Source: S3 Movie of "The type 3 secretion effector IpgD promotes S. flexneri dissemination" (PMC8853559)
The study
The authors infect human colonic epithelial HT-29 cells with the bacterium Shigella flexneri, which moves by actin-based motility and can push membrane protrusions into adjacent cells. They ask what IpgD, a secreted bacterial effector with phosphatidylinositol 4-phosphatase activity, does during cell-to-cell spread.

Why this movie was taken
It follows a ΔipgD mutant bacterium, lacking IpgD, at the border between two kinds of HT-29 cell mixed 1:1. All cells express membrane-targeted YFP (yellow); only some also express mCherry-β-actin (red), and labels mark the mCherry-Actin (+) and (-) cells. Bacteria express CFP (blue/cyan). White arrows are annotations. The yellow channel is shown in some frames and absent in others. Live spinning-disc confocal imaging, one image every 2 min; scale bar 2 µm. The printed clock appears to be h:min:s and reads 5:16:05 in both the first and last usable frames, so the file seems to pause or return to the same time point.

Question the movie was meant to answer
Do mCherry-Actin levels at the membrane around the bacterium in the protrusion change over time, and what happens to that bacterium?

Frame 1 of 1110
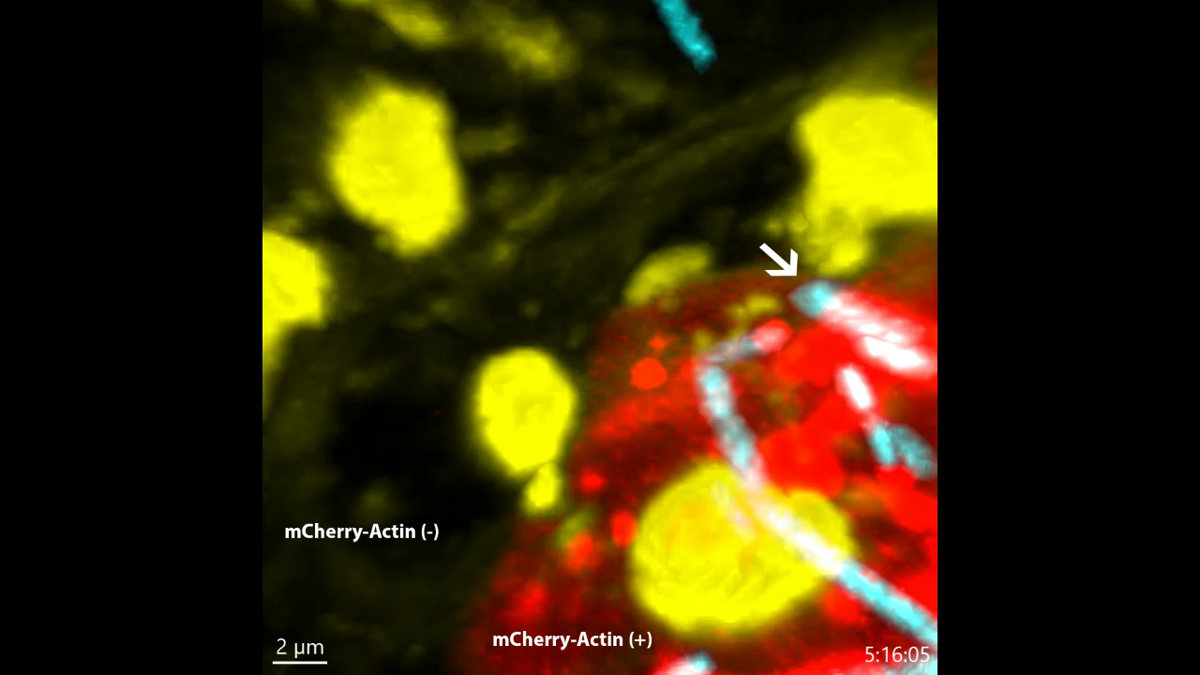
Shigella has colonised the mCherry-Actin (+) HT-29 cell and is moving through it close to the border with an mCherry-Actin (-) neighbour. From other work, the bacterial surface protein IcsA recruits host N-WASP and Arp2/3, and the resulting actin tail drives the bacterium against the plasma membrane. This can push a donor-derived protrusion into the adjacent cell, which normally resolves into a double-membrane vacuole from which the bacterium escapes.

The mixed culture makes actin's origin readable: mCherry-Actin surrounding a bacterium beyond the border must come from the donor cell. IpgD removes a phosphate from PI(4,5)P2, a lipid that helps tether and organise cortical actin, so its loss could plausibly leave actin persisting under the protrusion membrane. The movie can test that.

At 5:16:05, the arrowed ΔipgD bacterium lies just under the donor's edge with an actin-poor leading end, while strong mCherry-Actin overlaps its rear. A second bacterium lies alongside that rear, so the dense actin may belong to either one. The arrangement fits a bacterium being driven toward the border by actin, which would mean IpgD is not needed to get there, though one frame cannot show movement, and no protrusion has formed yet. Other bacteria lie deeper in the donor, and one without mCherry-Actin lies on the neighbour's side.

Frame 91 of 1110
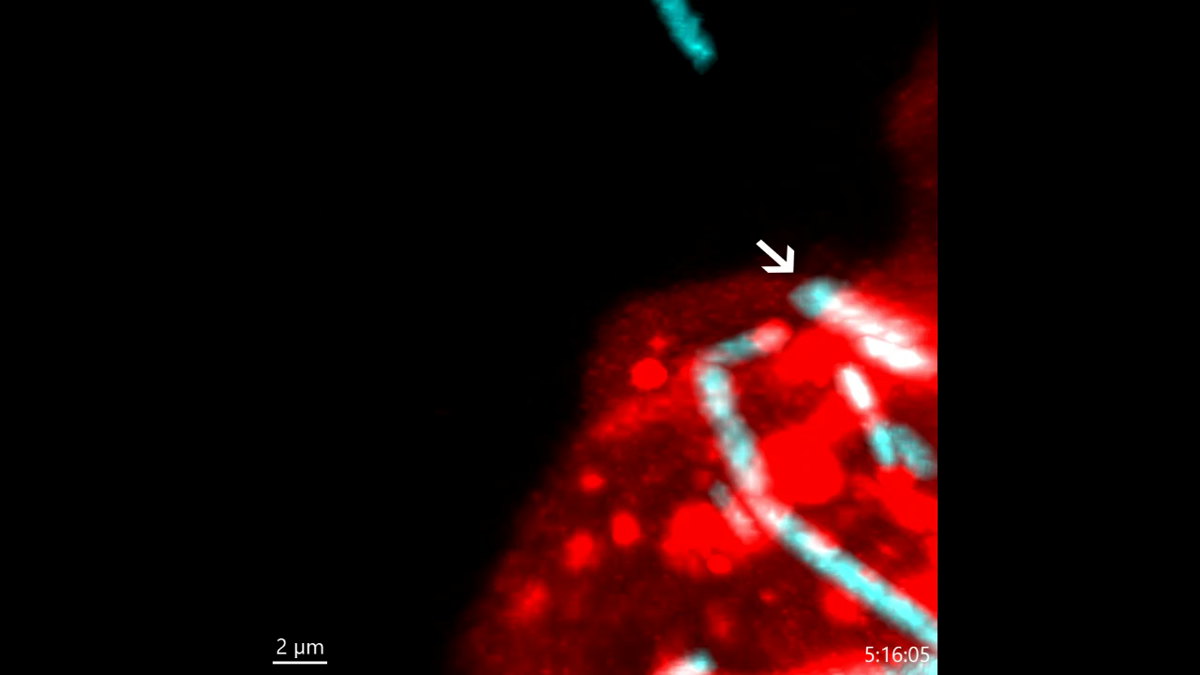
No biological time has passed: the clock still reads 5:16:05 and the bacteria have not moved. Only the membrane-YFP display has been removed, so the neighbour's darkness means it lacks labelled actin, not that the cell has gone.

The donor's actin boundary is now easier to read. A thin, weak band of mCherry-Actin, probably cortical and peripheral cytoplasmic actin, extends just under 1 µm beyond the arrowed ΔipgD bacterium's tip. This confirms that the bacterium is inside the donor, close beneath its edge. The strong mCherry-Actin overlapping its rear still fits a tail that could push it outward, although the bacterium lying alongside shares that signal.

This is a useful baseline: once the bacterium crosses, any mCherry-Actin around it can be compared with this weak peripheral signal. The bacterium on the neighbour's side has no detectable donor actin, although unlabelled recipient actin would be invisible here.

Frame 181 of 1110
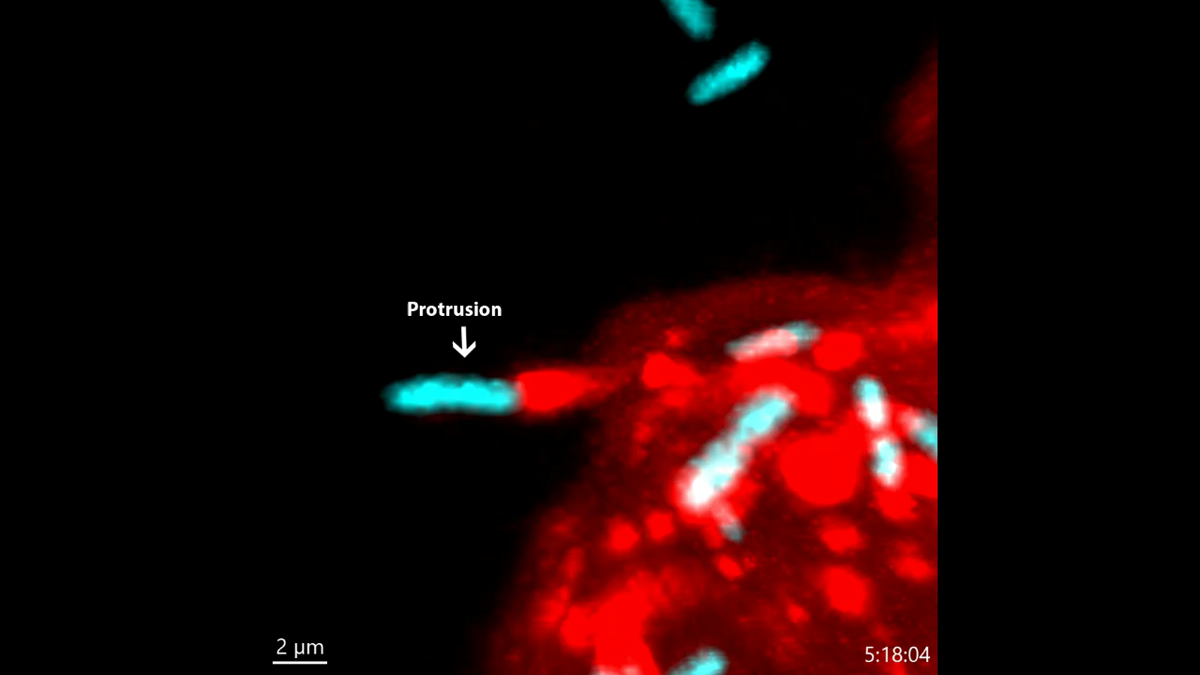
A ΔipgD bacterium has driven a protrusion out of the donor and into the space of the mCherry-Actin (-) neighbour. Its whole CFP-labelled body lies several micrometres past the donor's edge, trailed by a dense mCherry-Actin tail that tapers back toward that cell. Because the label comes from the donor, polymerisation behind the rear pole probably supplied the push, so IpgD is not required to form a protrusion. If this is the bacterium arrowed earlier, its tip moved about 16 µm in 2 min, plausible for actin-based motility, but the gap is too long to rule out another bacterium.

Actin is strongly polarised: intense at the rear, while the flanks and tip show at most a faint fringe. So the membrane around the bacterium has little detectable mCherry-Actin at this stage, a starting point for judging later accumulation. With membrane-YFP hidden, the enclosing membrane rests on the authors' protrusion label. Bacteria elsewhere in the neighbour still lack donor actin.

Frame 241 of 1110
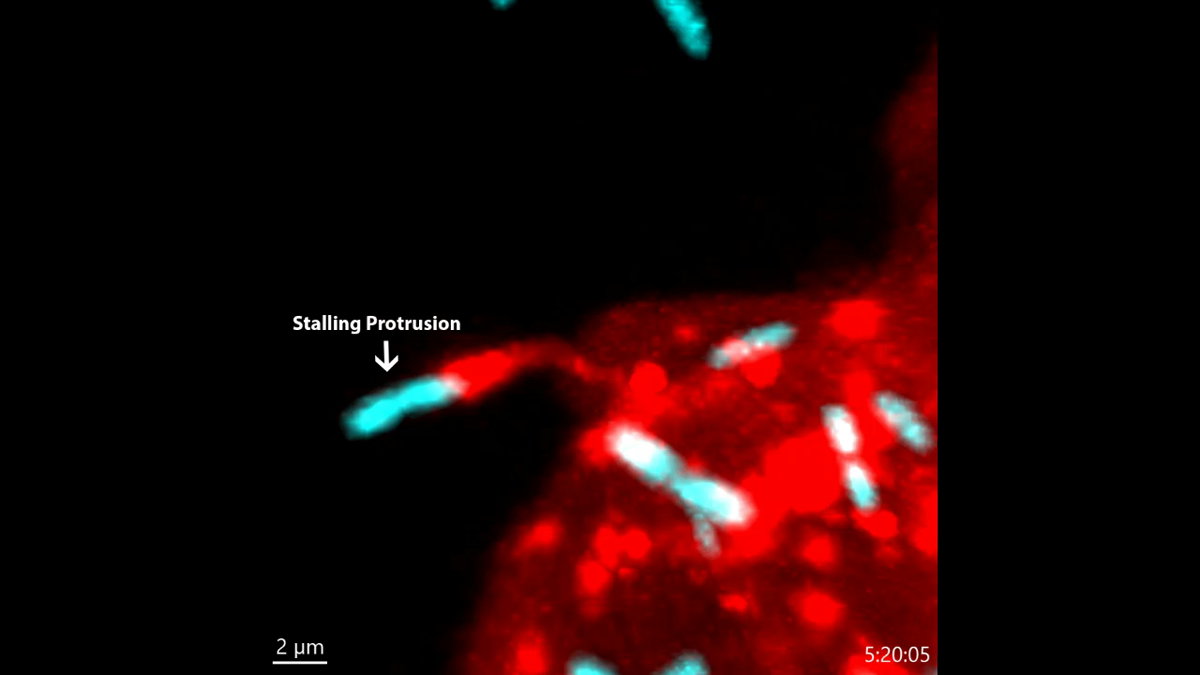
The ΔipgD protrusion has nearly stopped advancing while staying joined to its donor. The bacterium's tip gained about 2 µm in 2 min, but the donor's edge and its resident bacteria shifted roughly 1 µm the same way, so the real advance is only about 1 µm. This fits the authors' stalling label. The actin tail has not vanished: about 3 µm of dense mCherry-Actin still abuts the rear pole and slightly overlaps it, so loss of the tail cannot explain the stop. Resistance from the stretched membranes and the neighbour's cortex probably balances the push, or polymerisation has slowed; the signal shows how much actin is present, not its turnover.

Behind the tail, a thin, dimmer neck of mCherry-Actin, about 2.5 µm long, arches back to the donor. The bend could reflect buckling under load or relative movement of the two cells. Around the bacterium's flanks and tip, a very faint mCherry-Actin fringe has roughly doubled since the last image but is still under a fifth of the donor's typical level. Actin around the bacterium therefore begins to rise as the protrusion stalls, and the 2 min spacing cannot say which comes first. Inside the donor, a constricted, probably dividing bacterium carries actin at both outer poles.

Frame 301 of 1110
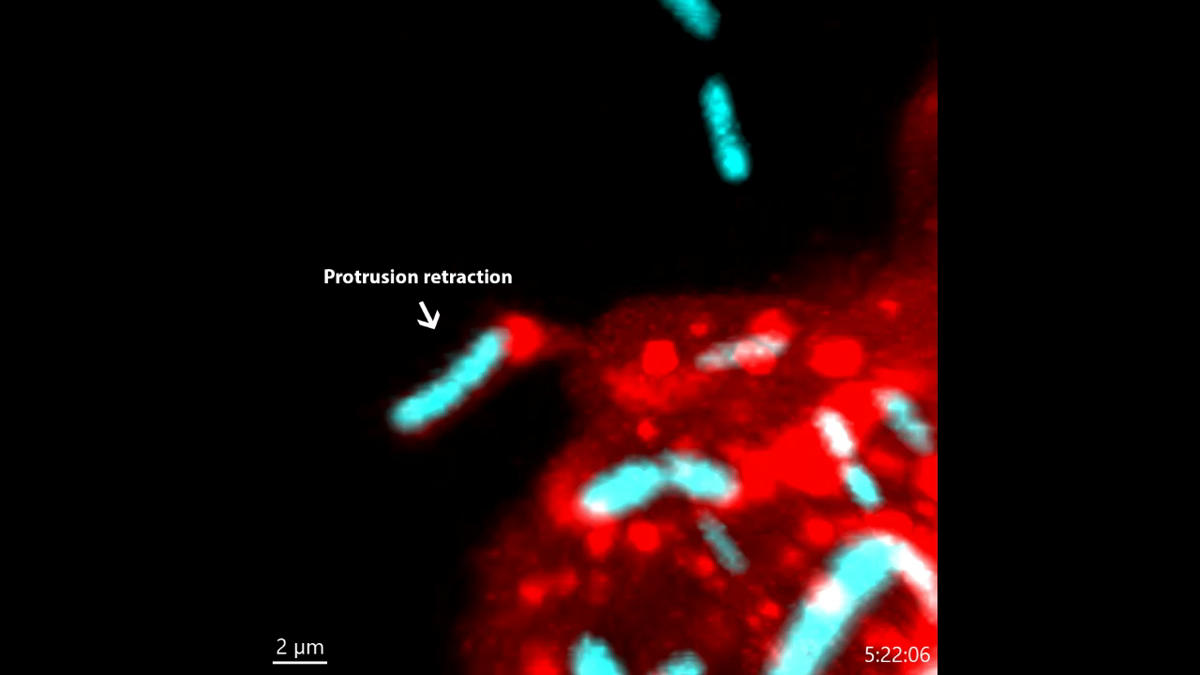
The donor is drawing the ΔipgD protrusion back, so the push from behind the bacterium no longer exceeds the inward pull. The bacterium's tip has withdrawn about 1.9 µm and its rear pole about 2.4 µm toward the donor in 2 min, while nearby donor bacteria barely shifted, so this is not drift. The bacterium stays outside the donor, tilted but intact.

The tail has collapsed from an elongated comet about 3 µm long into a compact mCherry-Actin cap about half that length at the rear pole. The neck linking it to the donor persists at nearly 3 µm, slightly thinner and dimmer. Older tail filaments have probably disassembled faster than new ones replaced them, leaving membrane tension to pull the protrusion in; donor contractility or pressure from the neighbour could also contribute.

A continuous mCherry-Actin fringe now follows the flanks and tip, roughly three times stronger than 2 min ago though still far weaker than the cap. The bacterium's CFP and the donor's overall actin signal barely changed, so a focus shift or CFP bleed-through is an unlikely source. The whole protrusion has shortened only slightly, too little to concentrate existing cortex this much. Donor actin is therefore accumulating around the bacterium as the tail shrinks, either by new assembly under the membrane or by actin redistributing from the tail.

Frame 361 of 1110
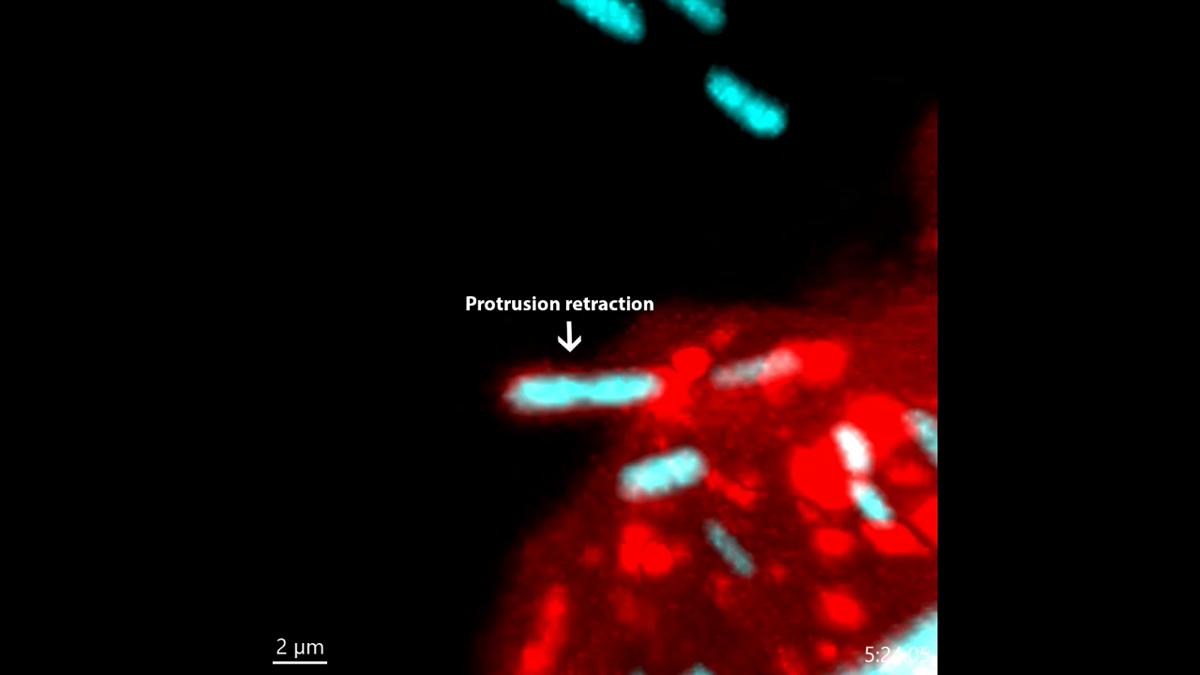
The donor is now reeling the ΔipgD protrusion in faster. The bacterium's tip withdrew about 4.2 µm in these 2 min, against 1.9 µm before. Part of this is the donor itself: its edge drew back about 1.6 µm and nearby donor bacteria moved 0.7–0.9 µm, so retraction relative to the donor sped up more modestly. Its rear pole has reached the donor's edge, and the thin neck is gone, probably because its membrane and actin were absorbed back into the cell. The mCherry-Actin cap now merges with a dense patch there, so actin is still present but is not holding the protrusion out against membrane tension and any contractile pull.

The mCherry-Actin fringe has strengthened by a further 1.8-fold and is continuous along the flanks and around the tip, where it now matches the donor's weak peripheral actin. Because the tip is far from the cap and the bacterium's CFP is unchanged, glare or bleed-through is an unlikely source, which strengthens the case for donor actin under the protrusion membrane. In this interval the protrusion lost more than half its length, so concentrated cortex or inflowing donor cytoplasm could account for the rise as well as new assembly. The bacterium itself stays intact, with a mid-body constriction suggesting division.

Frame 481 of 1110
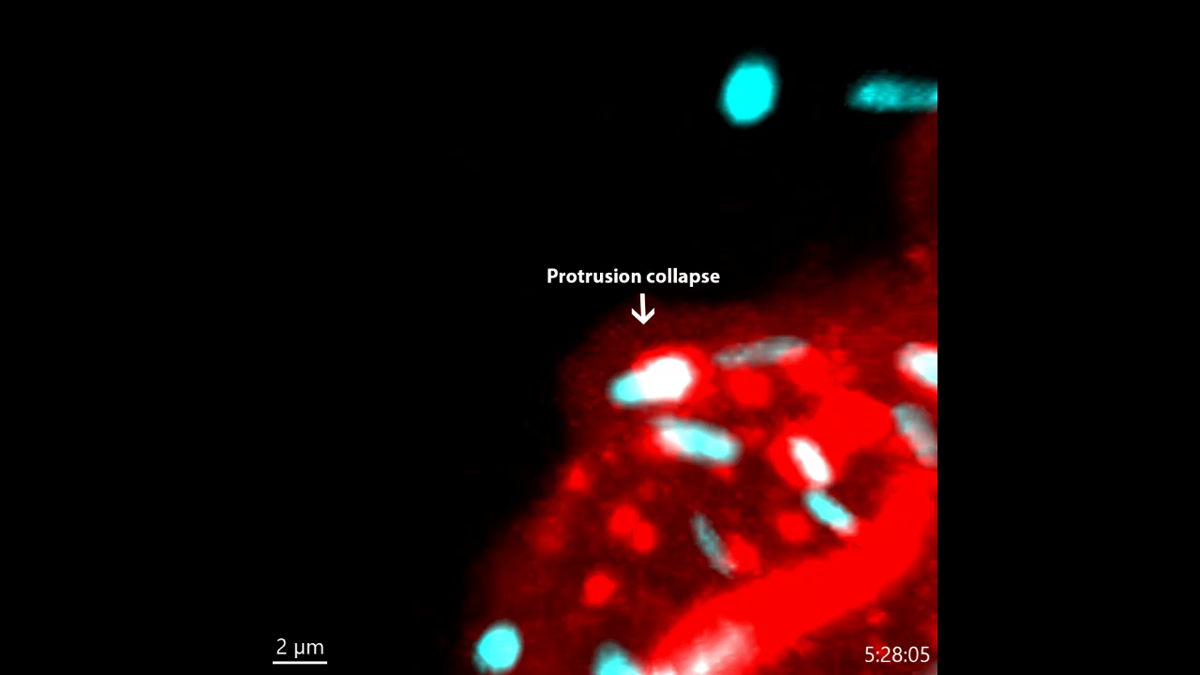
The donor has taken the ΔipgD bacterium back, so this spread attempt has failed without a vacuole forming in the neighbour. The bacterium's tip moved inward about 4 µm over 4 min, roughly half the previous speed. Midway, at 5:26:04, only the front of the bacterium still projected. By 5:28:05 the donor's weak mCherry-Actin margin extends almost 2 µm beyond it. The donor's edge also advanced about 1 µm around the bacterium in the last 2 min, so the collapse combines withdrawal with the cell body filling in, probably as protrusion membrane and cortex rejoin the periphery.

The mCherry-Actin fringe still wrapped the exposed tip at 5:26:04, slightly dimmer than before, though the bacterium's CFP also dimmed and focus may contribute. The actin coat that grew during stalling and retraction thus lasted until the protrusion collapsed; inside the donor it can no longer be separated from the cytoplasm. Dense mCherry-Actin now envelops the bacterium's rear half, perhaps from renewed IcsA-driven assembly or from merging with actin already there.

The bacterium looks much shorter, 3.3 µm against about 5.6 µm, but also wider and brighter, which fits tilting out of plane. A similar short rod lies beside it, so division is possible. Its CFP persists, with no sign of lysis. Intense, elongated actin elsewhere in the donor argues against a general loss of polymerisation.

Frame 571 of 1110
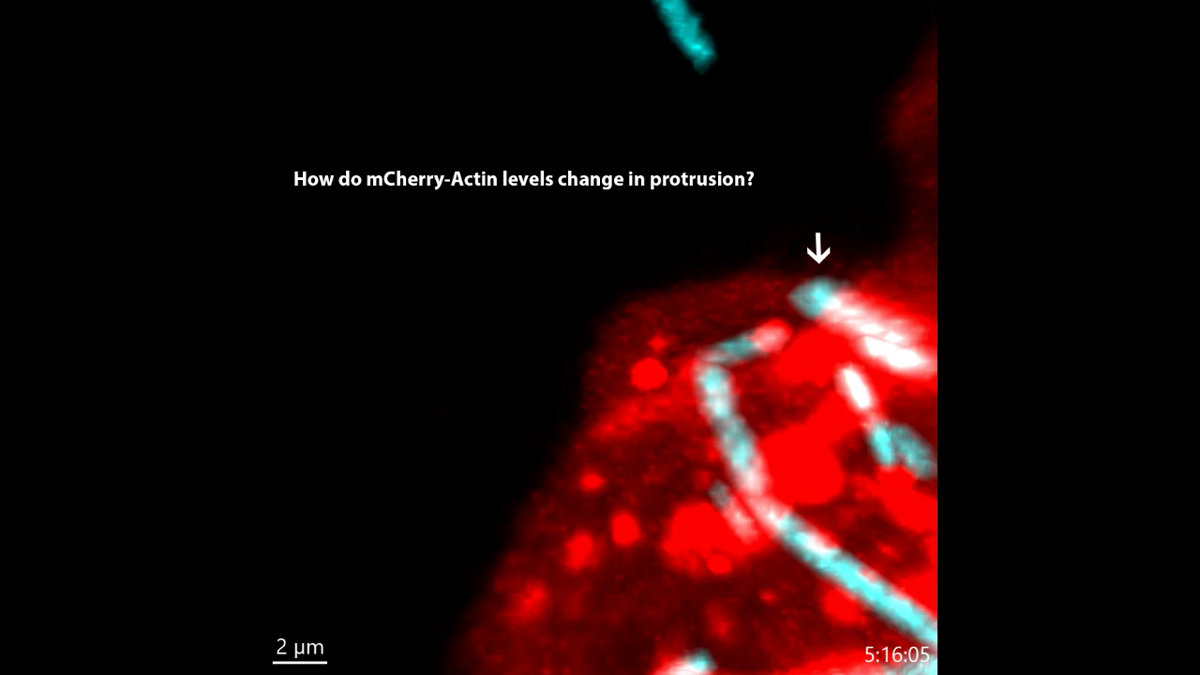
The system has not carried the recaptured ΔipgD bacterium into a new attempt: the clock is back at 5:16:05, so this is the same pre-protrusion state replayed to focus on actin. The arrowed bacterium again lies just beneath the donor's edge, with a leading end poor in mCherry-Actin.

Comparing this state with the later images shows how active the donor is. Here several bacteria form a bent, end-to-end file nearly 15 µm long, probably daughters not yet separated, with patches of mCherry-Actin along it. That file was already gone at 5:18:04, only 2 min later, and the bacteria then seen in the same region kept changing position and orientation. So fast a break-up points to actin-driven movement without IpgD, with some bacteria probably leaving the focal plane, more than to division, which would be hard to complete in that time.

For the replay's question, the useful test is the thin mCherry-Actin fringe beside and ahead of the bacterium, kept separate from its tail.

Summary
ΔipgD Shigella use host actin polymerisation to reach and push out the HT-29 cell's membrane. Here the push succeeded but the protrusion did not mature. At 5:16:05 a bacterium lay just inside the donor's edge. By 5:18:04 a bacterium, possibly a different one given the roughly 16 µm gap, was in a protrusion several micrometres into the mCherry-Actin (-) neighbour, behind it a dense mCherry-Actin tail of donor origin. By about 5:20 it had stalled with the tail still present and a faint actin fringe beginning to rise around the bacterium. By 5:22:06 the tail had shrunk to a cap at the rear pole, the fringe was clear, and the donor was drawing the protrusion back. Retraction sped up by 5:24:05, helped by the donor's own edge drawing back. At 5:26:04 only the bacterium's front still projected, and by 5:28:05 it was back within the donor's margin, with no vacuole seen. Probably membrane tension, perhaps with contractility, outweighed a weakening push. The movie then replays from 5:16:05, showing mCherry-Actin alone from 5:18:04 to 5:26:04.

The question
Yes, mCherry-Actin around the bacterium rises. In a thin ring around its distal half, the displayed signal goes from about 10 (of 255) at 5:18:04 to 21, 60 and 108 at 5:24:05, then 88 at 5:26:04. The donor's median stays at 111–134 and the bacterium's CFP is steady to 5:24:05, which argues against display scaling, bleed-through or focus as the main cause. The authors' replay labels (low, increasing, high) agree. Concentration of existing cortex cannot explain the rise to 5:22:06, when the protrusion had barely shortened, but could contribute later. New assembly and actin released from the tail remain possible, and the tail is too saturated to balance the budget. The fate is clear: the protrusion retracts and the bacterium returns to the donor, intact (frames 301–481).

This movie cannot tie either result to IpgD. In a companion movie a wild-type bacterium forms a vacuole-like protrusion and escapes its vacuole, while another ΔipgD protrusion retracts and collapses, but neither carries an actin marker. In earlier HT-29 work, 13 of 60 wild-type protrusions also collapsed (PMC4236203). Wild-type normally passes through collapse of the protrusion's neck (PMC4786538); here an actin-filled neck persisted until retraction. That persistent actin blocks vacuole formation remains a hypothesis.

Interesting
1. The tail and the fringe changed in opposite directions: dense tail actin roughly halved between 5:20:05 and 5:22:06 while the fringe nearly tripled. Polar actin may have been redistributed along the membrane, or a separate cortical assembly may have started as propulsion failed. Confidence: high for the sequence, low for the cause. Test with photoactivatable actin and second-scale imaging.

2. The protruded bacterium swung about 40° between 5:18:04 and 5:22:06, then back by 5:24:05, with a mid-body constriction at 5:20:05, 5:24:05 and 5:26:04. It may pivot on a flexible neck under forces from the neighbour, while continuing to divide. Confidence: high for the swing, low for division. Test with an FtsZ reporter, 3D imaging and myosin inhibition in each cell type separately.

3. A bacterium on the neighbour's side appears at 5:18:04, is absent from view at 5:20:05, and then changes orientation from 5:22:06 onward, turning end-on by 5:28:05, always without mCherry-Actin. Unlabelled recipient actin may move it, or it may be extracellular. Confidence: low that it is one bacterium, low for the mechanism. Test by labelling recipient actin in another colour and staining extracellular bacteria.

